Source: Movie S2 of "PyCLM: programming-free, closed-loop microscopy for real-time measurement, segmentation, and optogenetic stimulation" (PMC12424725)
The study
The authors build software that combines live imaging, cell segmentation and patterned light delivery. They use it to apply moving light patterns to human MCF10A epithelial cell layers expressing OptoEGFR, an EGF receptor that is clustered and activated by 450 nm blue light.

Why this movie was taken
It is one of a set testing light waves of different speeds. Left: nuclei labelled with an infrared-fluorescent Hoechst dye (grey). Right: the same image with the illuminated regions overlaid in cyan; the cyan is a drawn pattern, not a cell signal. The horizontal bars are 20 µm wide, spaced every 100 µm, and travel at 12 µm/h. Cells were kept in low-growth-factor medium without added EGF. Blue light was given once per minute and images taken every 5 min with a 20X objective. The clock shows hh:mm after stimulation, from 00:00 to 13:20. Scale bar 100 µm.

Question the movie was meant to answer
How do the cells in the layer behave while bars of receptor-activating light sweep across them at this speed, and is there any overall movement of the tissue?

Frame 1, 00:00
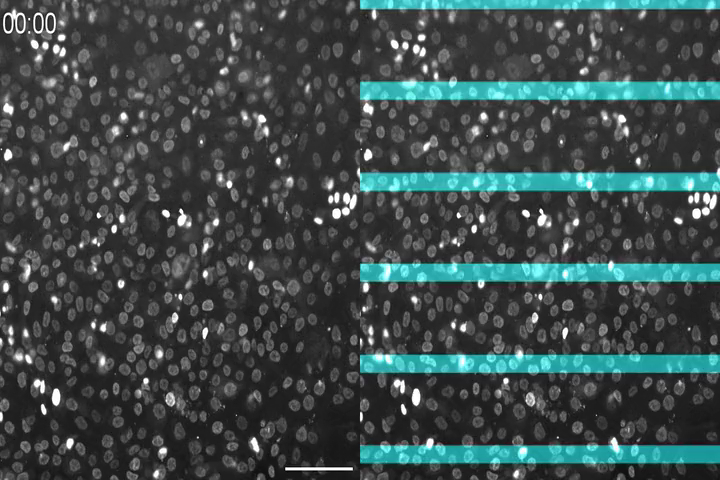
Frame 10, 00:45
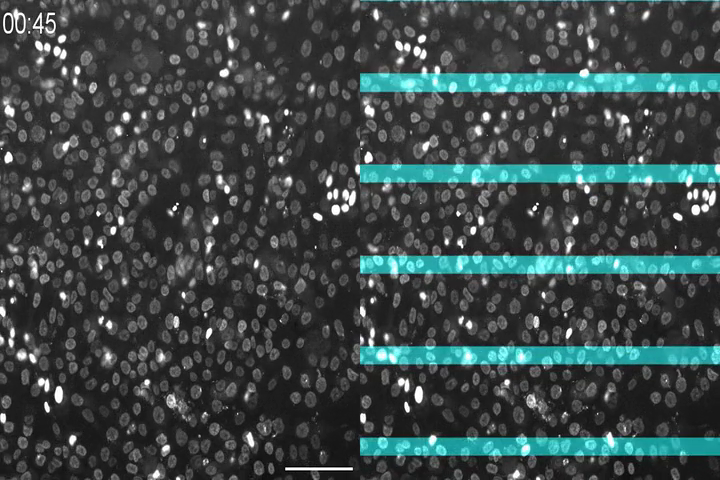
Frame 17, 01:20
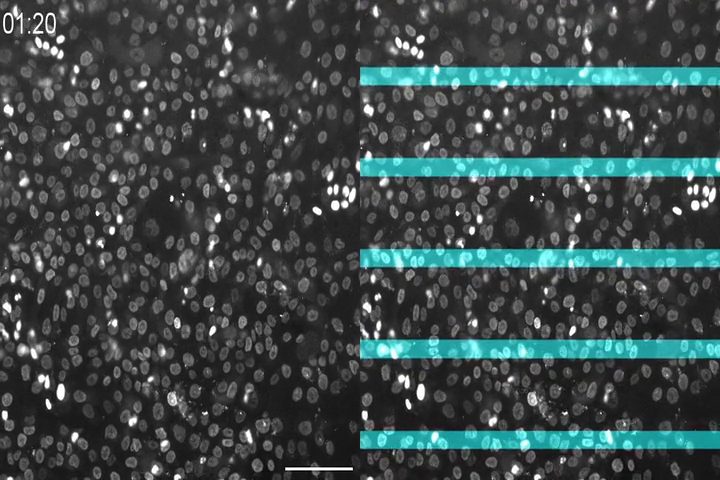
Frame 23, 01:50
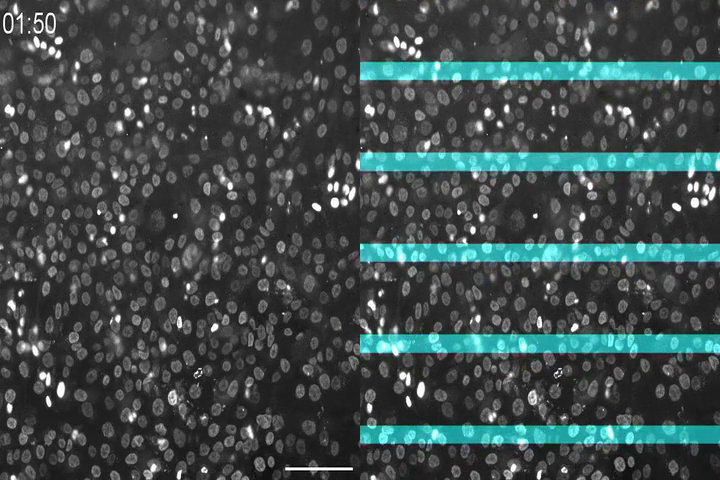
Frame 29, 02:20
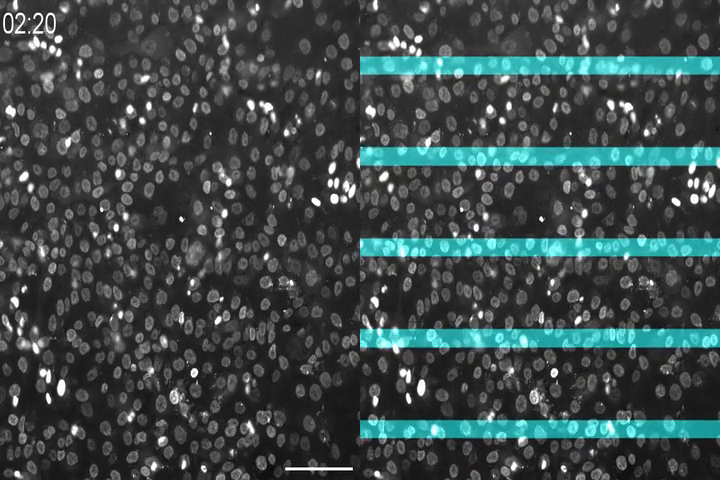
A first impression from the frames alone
Entrainment may be tuned to wave speed, with longer exposure for cells that follow. At 12 µm/h the tissue is carried along, whereas the notes report only about 3 µm of gain under 50 µm/h bars. A stationary cell is lit for under two hours per pass, but one moving with the wave at 4 to 6 µm/h stays lit for about 2.5 to 3.3 h. That is a possible positive feedback: moving cells receive more signal and so keep moving. It predicts a wave speed of best transport, and perhaps a threshold below which some cells lock to the bar. The feedback is inferred; this movie alone has a single speed.

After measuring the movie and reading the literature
Slow light waves carry cells; no lock-in seen
Slow bars of receptor-activating light carry a cultured epithelial layer along at about 5 µm/h and fast bars do not, as the authors already report; cells that follow a bar stay lit longer per pass, but in the one slow-wave dish available we found no sign that this extra light makes them keep following.

First, what could not be tested: the movies give one dish at each of two wave speeds, and none changes exposure independently of speed. The optimum comes from the paper's figure, and my feedback tests describe one dish.

A sheet of MCF10A cells swept by EGFR-activating light is carried along by slow bars and left in place by fast ones. Under 12 µm/h bars, 440 of 444 long tracks moved with the wave; under 50 µm/h bars, 365 of 694 did. Mean speeds were 4.86 and 0.14 µm/h. Block correlation agrees on the contrast but gives 3.7 for the slow wave, and that dish also drifts sideways at 2 µm/h, so its absolute speed is uncertain. The roughly 3 µm gain under fast bars accrues almost wholly in the first two hours.

The exposure arithmetic holds. Across 164 complete crossings the slow bar lights a cell for a median 2.4 h, against 1.67 h if it stood still. But followers also wait longer for the next bar, so time spent lit rises only from 21.0% to 22.9%.

Does longer light keep cells following? Three results say no. Extra time at favourable phases adds about 0.1 µm/h. Thirty of 444 tracks stayed lit for four hours or more, against 49±5 expected with no memory of light and 75±4 with a modest feedback. Recent light predicts slower movement at fixed phase and past speed, in both halves of the movie and of the field, while bars shifted as a sham give nothing significant.

Other results leave room for it. The regression is weak for small feedback. The deficit of long riders appears only in early-starting tracks, and no simple lag explains it. Long riders are faster, 7.0 against 4.8 µm/h, though kinematics predicts that too. The paper's Fig. 2E shows mean speed still rising four hours after the bar centre passes; in S2 it falls by then, on only 37 crossings. Weak, saturating or sheet-wide feedback therefore remains possible.

The paper already holds the main prediction. It plots a peaked speed curve near 5 µm/h at 12 µm/h, with no overlap between 12 (n=5) and 50 (n=3), and notes that many cells change phase slowly. Equal duty cycle rules out dose alone. Related tuning is in print for Dictyostelium, and the residence-time idea for light-driven particles.

Verdict: a real observation; the optimum is the authors' result; the proposed positive feedback is not supported at single-cell level in this dish, and its mechanism is untested.

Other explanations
1. Exposure feedback or bar locking, the reader's idea. For: c, d, e above. Against: 1-4 above. A feedback weaker than about 2-4 µm/h per hour of light, one saturating early, or one acting through the shared flow of the sheet is not excluded. About 14%.
2. Light dose alone. Duty cycle is 20% at both speeds, lit fraction differs by under 2 points, transport differs more than 30-fold. About 1%.
3. Dish variation. Fig. 2C by eye: about 2.4-5.8 µm/h at 12 (n=5 tissues), about -0.3 to 0.7 at 50 (n=3); no overlap. But 12 overlaps 6, 18, 24 and 30 µm/h, so the exact peak is less secure. About 2% for the 12-versus-50 contrast.
4. Stage drift. Could bias S2's mean, not its phase modulation. About 3% as sole cause.
5. Drift of cells oscillating in the wave: about 0.1 µm/h; too small to set the optimum.

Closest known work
PMC12424725 (source, opened) is nearest: same data, reports the optimum and the slow change of phase. Left over as new: dwell times and the test of exposure feedback, which came out negative.
PMC4272253 (opened in passages): Dictyostelium in imposed cAMP waves; movement only at intermediate transit times, Doppler effect invoked for slow waves. Differs: single amoebae, moving towards the source.
PMC6555803 (opened in passages): light-driven particles; slow pulses carry them, fast ones do not, and speed rises as residence time in the pulse grows. Same residence-time idea; differs in being non-living and memoryless.
PMC7892579 (opened in passages): ERK-wave sheet model with flow against or with the wave depending on parameters; no speed scan in passages read.
PMC7935486, PMC8548211: search results only.

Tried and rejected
Lagged phase response (30-120 min) as cause of the missing long riders: 40-45 expected at 4 h or more, 30 seen. Dead nuclei as source of transport: ordinary nuclei move 4.86, bright ones 4.36 µm/h; including all nuclei leaves the light coefficient negative, -0.87. Repeated frames: none. Runaway acceleration: 2-h means rise to 5.9 at 6-8 h, then fall to 3.5. S1's lit interior as an exposure test: dropped, symmetry hides net speed. First PIV script failed, rerun in a check.

